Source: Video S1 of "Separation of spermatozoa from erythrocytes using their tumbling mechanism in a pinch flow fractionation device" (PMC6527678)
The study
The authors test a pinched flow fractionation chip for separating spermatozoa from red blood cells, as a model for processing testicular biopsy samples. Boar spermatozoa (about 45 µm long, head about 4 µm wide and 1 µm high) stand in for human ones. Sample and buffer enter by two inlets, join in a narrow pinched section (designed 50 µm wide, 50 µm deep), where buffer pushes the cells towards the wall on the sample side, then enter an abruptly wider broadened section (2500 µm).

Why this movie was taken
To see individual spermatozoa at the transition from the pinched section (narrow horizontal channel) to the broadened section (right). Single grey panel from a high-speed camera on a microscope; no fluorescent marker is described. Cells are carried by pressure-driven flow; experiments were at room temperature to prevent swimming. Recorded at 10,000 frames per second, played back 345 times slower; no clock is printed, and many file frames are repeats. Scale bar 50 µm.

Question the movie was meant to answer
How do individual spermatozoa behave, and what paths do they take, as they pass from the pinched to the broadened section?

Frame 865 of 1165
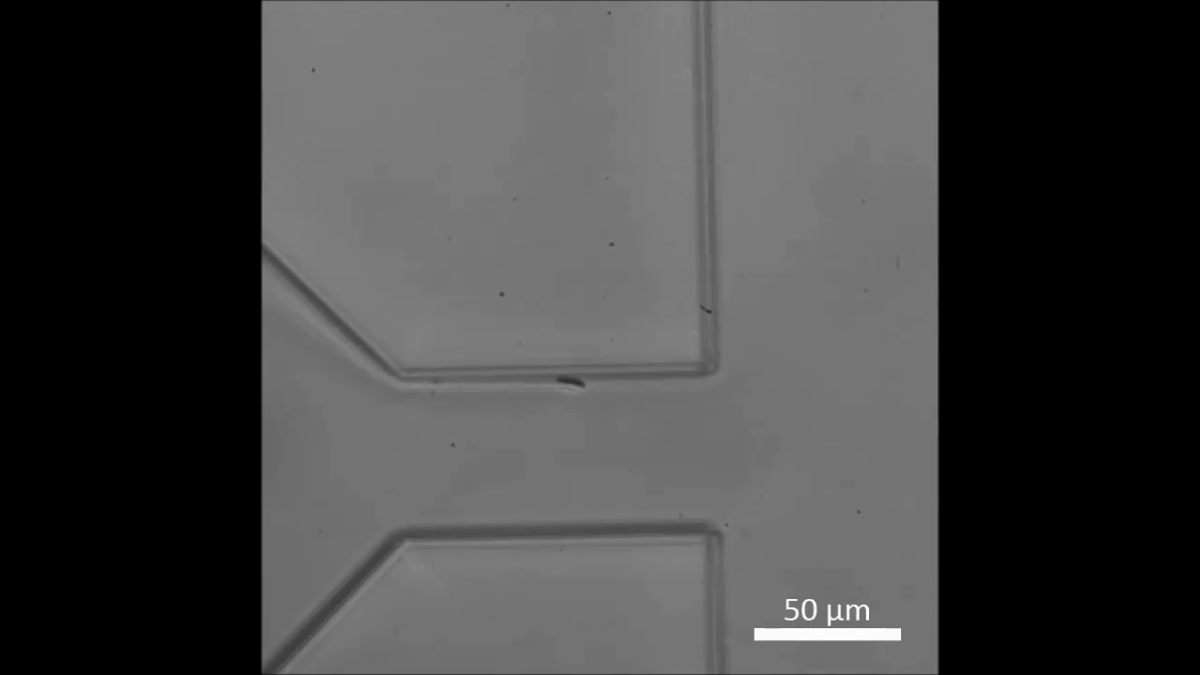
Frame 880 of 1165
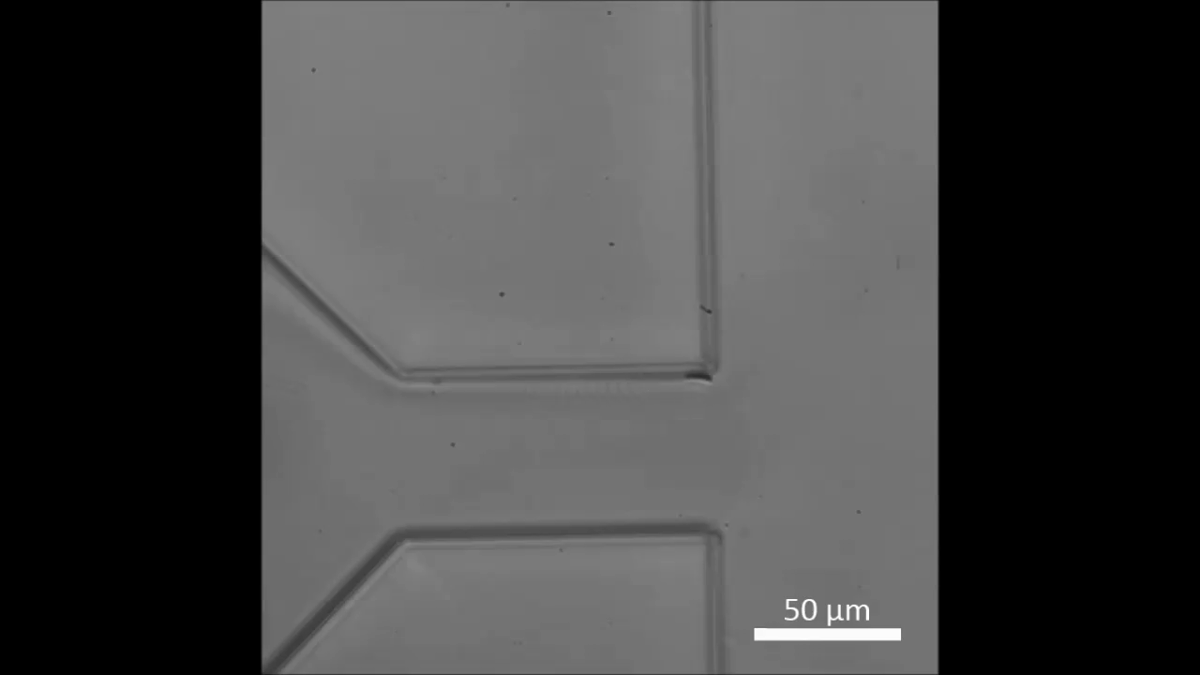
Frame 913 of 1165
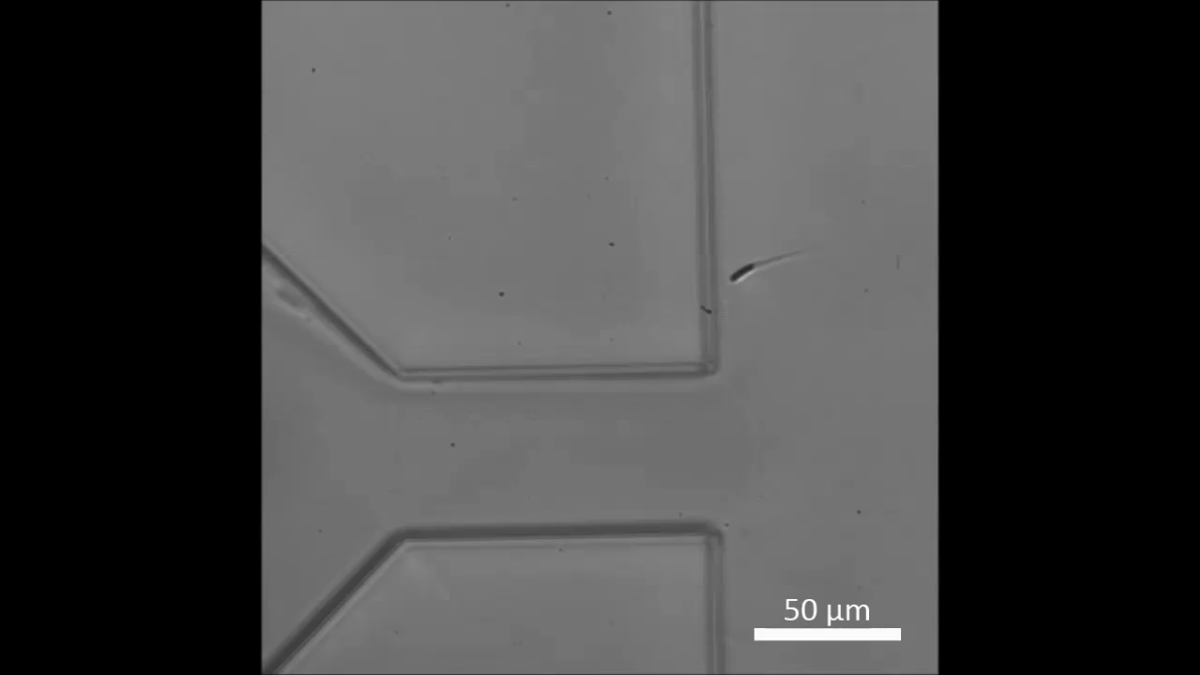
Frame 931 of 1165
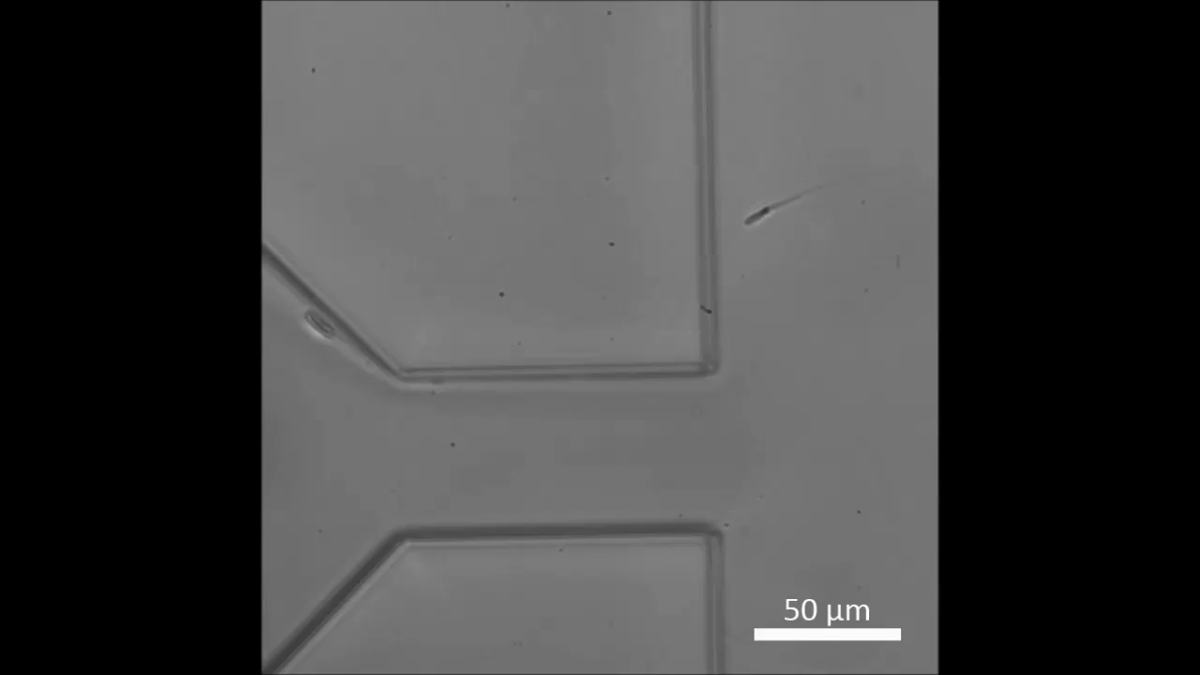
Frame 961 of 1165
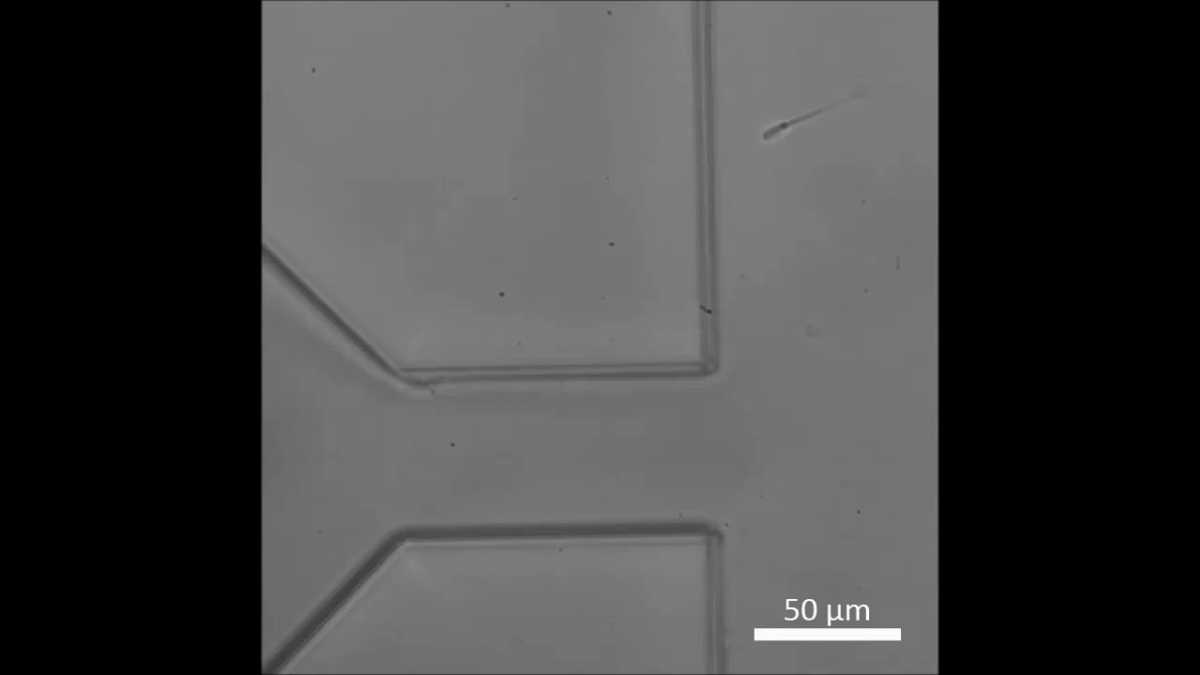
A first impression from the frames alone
Two sperm nearly touching the same pinch wall leave on clearly different lanes. Seen: the third and fourth heads both ride about 1–2 µm from the pinch wall, yet just after the corner the third is about 7 µm from the side wall and the fourth about 21 µm, ending at about 28 and 43 µm. Ideal pinched flow fractionation assumes that distance from the pinch wall maps onto one outer streamline. Inference: an elongated cell crosses streamlines while rotating at the corner, so the expansion itself re-sorts cells and is not just a passive magnifier. Unlike the second sperm, which left the wall inside the pinch, the fourth stays there until just before the exit, which isolates the corner's contribution.

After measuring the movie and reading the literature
Sperm flips near the exit shift lanes
Two sperm that slid along the same narrow wall left on lanes about 15 micrometres apart, but one had already flipped off the wall before reaching the corner, and that tumbling shifts sperm between lanes is already the paper's own explanation.

In pinched flow fractionation a cell's distance from the narrow wall should fix its outer streamline. The first reader saw two sperm ride the same wall and leave on different lanes, and concluded that the corner itself re-sorts cells.

What could not be tested comes first: cell depth was not recorded, no body-and-tail simulation was run, and the movie holds four sperm. The other two movies cannot test the point.

The lane difference is real for this pair. Head tracks put the third sperm 30 µm and the fourth 46 µm from the side wall at the top of the field, after both ran within about 2 µm of the apparent wall for most of the pinch. The reader's premise that they reach the corner together is wrong. In the last 30 µm of the pinch the fourth, tail ahead, starts to flip and its head moves from about 2 to 4.4–5.1 µm, while the third stays flat. The fourth was also slower and blurrier, so a depth difference may contribute.

The corner still matters for the third sperm. Two debris specks with its speed lie within 1 µm of it just past the corner but end at 16–17 µm, not 30. Its tail is swinging outward meanwhile; that the tail pulls the head is inference.

A simple flow model agrees in direction for wall offsets of 2–4 µm: the fourth gains about 4 µm of streamline inside the pinch, the third 2.2–2.7 µm after the corner. Several results limit it. The fourth also gains 1.5–2.9 µm around the corner and then falls back. The second ends far inside its predicted lane. The first is close to passive. Whether the exit narrows or widens the pair's gap depends on whether one counts from 12 or from 30 µm upstream.

Outward crossing is thus clear in 3 of 4 sperm, after the corner in 1 of 4. Both tail-leading sperm took outer lanes and both head-leading sperm inner ones, but leading tails are faint, and one outer cell was further out from the start.

The source paper already states the mechanism: sperm tumble at the transition, the tail enters faster streamlines, and lanes shift outward and broaden, with an angle-to-distance correlation known to me only from its caption. What remains is single-cell detail and a correction of the reader's claim. Scoring leading end, depth and flip position in many sperm would test the rest.

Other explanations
(a) The reader's strict form: two equal sperm are separated by the corner alone. Probability 0.1. For: S3 crosses streamlines after the corner; S4 gains a further 1.5–2.9 µm around it; counted from 30 µm upstream, the exit region as a whole creates the gap. Against: S4's head is 4–5 µm further out before the corner.
(b) Different depths or streamlines from the start. As a part cause 0.35, as sole cause 0.1. For: S4 slower and blurrier. Against as sole cause: S4's outward move while rotating is seen. Untested directly.
(c) Measurement artefact. Probability 0.05. Wall error is real but common to both; head-only and whole-blob tracks give the same lanes. Head tracking of S3 jitters by 1–2 µm at y=320–310 px.
(d) Active swimming. Under 0.02: flow is far faster than swimming (established knowledge).
(e) Inertial lift or a local flow disturbance. 0.05: 2 of 2 specks on S3's path show no such shift; the model has no inertia, so it cannot exclude this.

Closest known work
PMC6527678 (source, opened) is nearest: same cells, chip, movie and mechanism. Left as new: only the single-cell detail, namely a flip starting inside the pinch (S4), streamline crossing after the corner measured against passive specks (S3), and the untested leading-end pattern.
PMC5052630 (opened, passages): red cells change lane in pillar arrays through tumbling and orientation; different cell and device.
PMC5002493 (opened, keyword search with no match on shape or rotation): simulated pinched flow sorting by size.
PMC8000912 (abstract only): review of rotation and lateral migration of non-spherical particles.
PMC8042033 (abstract only): inertial sperm recovery.
Liu et al., cited in the source for poor focusing of sperm, was not opened.

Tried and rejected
Whole-blob centroids replaced by head-only tracking, because tails shift the centroid. 'Final lane' rejected: paths still diverge. A model without wall offset rejected because specks then crossed streamlines. My earlier statements that all four sperm cross streamlines and that the corner narrows the gap were cut back after a check: S1 is close to passive, and narrowing depends on where the corner is taken to begin. An automatic tail-ahead score did not settle S2. Fig. S1 could not be displayed. First loading script ran out of memory. Searches found no paper linking leading end to lane in pinched flow, but cover only titles and abstracts of open papers.

